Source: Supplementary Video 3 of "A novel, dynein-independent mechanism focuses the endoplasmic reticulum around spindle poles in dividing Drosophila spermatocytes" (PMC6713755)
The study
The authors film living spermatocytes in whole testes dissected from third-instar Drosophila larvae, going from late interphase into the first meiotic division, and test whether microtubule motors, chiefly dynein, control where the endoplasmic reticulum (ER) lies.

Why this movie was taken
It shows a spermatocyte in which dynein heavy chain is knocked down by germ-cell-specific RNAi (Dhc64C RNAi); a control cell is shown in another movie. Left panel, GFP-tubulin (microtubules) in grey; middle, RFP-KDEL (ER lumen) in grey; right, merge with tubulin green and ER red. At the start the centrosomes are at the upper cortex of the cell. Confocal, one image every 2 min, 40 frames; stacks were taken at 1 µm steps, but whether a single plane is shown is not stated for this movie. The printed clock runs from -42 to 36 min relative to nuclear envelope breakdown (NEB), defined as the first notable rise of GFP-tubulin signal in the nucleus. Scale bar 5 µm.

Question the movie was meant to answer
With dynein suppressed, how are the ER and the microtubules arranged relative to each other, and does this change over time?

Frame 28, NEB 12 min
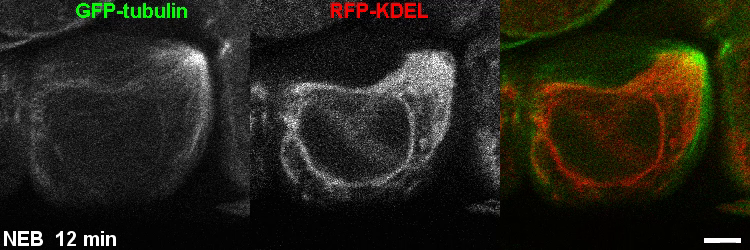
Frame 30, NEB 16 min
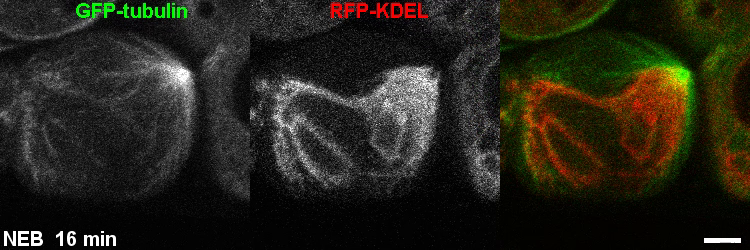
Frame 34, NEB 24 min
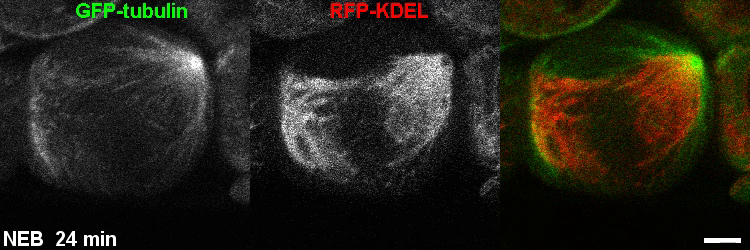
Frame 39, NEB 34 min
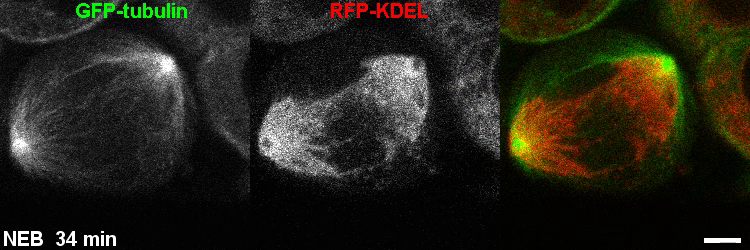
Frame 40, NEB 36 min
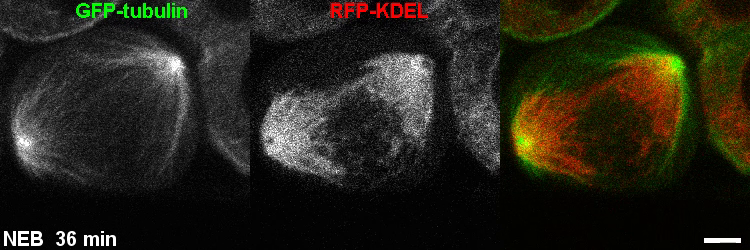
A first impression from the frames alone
A microtubule rod, then a ring, forms where a membrane pocket had been. Seen: the near pocket is outlined by ER sheets at 14-20 min and becomes a dimmer oval inside the ER mass at 22-26 min. A short GFP-tubulin rod appears in or beside this oval at 26-28 min, then a small ring at 30-32 min. At 30 min the ring appears to match an RFP-KDEL ring. It is detached from both asters. Known: microtubules can form near remnant nuclear membranes when centrosomes stay cortical. Inference: the pocket may hold a bivalent whose own microtubules form a miniature spindle, with rod and ring being side and end views. Alternatively, microtubules coat a membrane vesicle.

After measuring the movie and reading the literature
Short microtubule rod forms away from both asters
In one fly sperm-precursor cell low in dynein, a short microtubule bundle appears where a membrane pocket had been, joined to neither aster in the plane filmed; this fits the known way these cells start a spindle without centrosomes, while the later 'ring' is only a half-rim around a dark hole.

First, what could not be tested: this cell has no chromatin or growing-end marker, only one plane is available, and no second dynein-knockdown cell with tubulin was filmed in the supplements. Everything below rests on one rod in one cell.

In Drosophila spermatocytes the nuclear envelope ruptures but its membranes persist. With dynein low, the centrosomes stay at the cortex. The question is whether a microtubule rod and then a ring form where a membrane pocket had been.

The rod is real. At 26 and 28 min after NEB it stands about 40 grey levels above its flanks, against a null maximum of 11-12, and is roughly 2-3.5 um long. It joins neither aster in the plane and is nearly perpendicular to the near aster's radius. A blind test finds isolated bundles in 4 of 16 knockdown frames, all at this site; it also passes 2 of 19 control frames, so isolation alone is not specific to dynein loss.

The ring is a half-arc. Its rim exceeds the surroundings in 3 of 12 sectors at 30 min and 6 of 12 at 32 min, where the null maximum is 5. ER does surround the hole at 30 min.

The reader missed an earlier step: from 14 to 20 min tubulin already lies on ER walls of pockets on both sides of the former nucleus. On the right these lines run near-radially to the aster, so some may be astral. Channel shift hides which membrane face they occupy, and the section changes between frames.

The best reading is ordinary for these cells: non-centrosomal spindle microtubules beside envelope remnants. Rebollo et al. showed this with cortical centrosomes in 10 of 10 reconstructed cells, starting 9-13 min after NEB, earlier than the rod here. The paper's Fig. 2b shows this very cell at +52 min with a spindle inside an ER compartment and both asters detached. That the rod seeds that spindle is inference; its tilt differs and the movie ends at 36 min.

The main rival is microtubules on a membrane fold or vesicle; Fig. 6b, in a double knockdown, shows an ER circle with a faint tubulin rim. A bivalent's own mini-spindle is untested and nothing here favours it.

All six main figures were viewed. The authors skip 14-32 min for this cell in Fig. 2b, and the text read does not mention the rod. I score it a new case of a known kind, of modest interest.

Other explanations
1. Microtubules, astral or not, lying on a membrane fold or vesicle, cut edge-on as a rod and then round a hole: about 23%. For: tubulin lies on pocket walls at 14-20 min; ER rings the hole at 30 min and a tubulin half-arc exceeds null at 32 min; Fig. 6b, klp61F + Dhc64C RNAi at +98 min, shows an ER circle with a faint tubulin rim. Against: the 26-28 min rod is nearly perpendicular to the near aster with no in-plane link, and ER is not raised along it the way it is along the walls. Overlaps with the main explanation.
2. A bivalent with its own miniature spindle: about 10%. For: kinetochores can start microtubules in these cells; the hole, roughly 1.5 x 3 um by eye, could be a chromosome shadow. Against: no chromatin marker; no bipolar shape; the ring is a half-arc; Rebollo found no significant correlation between nucleation sites and chromosomes.
3. Bundle from a neighbouring plane brought into view by rotation: about 6%. For: the section changes. Against: nothing measured excludes it.
4. Noise or display artefact: about 1% for the rod.

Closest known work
PMC317275, Rebollo et al. 2004, opened, nearest: same cell type with centrosomes kept at the membrane by asp mutation or colcemid; microtubules begin near nuclear-envelope remnants (10 of 10 reconstructed cells) 9-13 min after NEB, away from asters and chromosomes, bundle, and form an anastral spindle. Left as new here: a single such bundle in a dynein-knockdown cell with an ER marker, later, and beside an ER-ringed hole.
PMC4042853, Savoian and Glover 2014, opened: acentrosomal microtubules start at several nuclear sites including kinetochores; membranes keep partly delineating the former nucleus. Differs: asl mutants or regrowth after colcemid.
PMC6713755, the source, opened: centrosome-free spindle in this same cell at +52 min and a tubulin-rimmed ER circle in Fig. 6b; the early rod is not described.
PMC5004606, not opened, search abstract only: lamin persists along the spindle envelope in male meiosis I.

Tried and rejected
Inner versus outer membrane face: rejected, the offset resembles the channel shift. Phase correlation for registration: scattered, unusable values. Tracking the dark hole over frames 30-40: no continuous track. Closed ring: rejected, 3 of 12 and 6 of 12 sectors. My first statement that the control has no isolated bundle: withdrawn, 2 of 19 frames pass. My first statement that the 18 min wall line continues to the aster: narrowed, it passes as isolated; only the 20 min line continues.

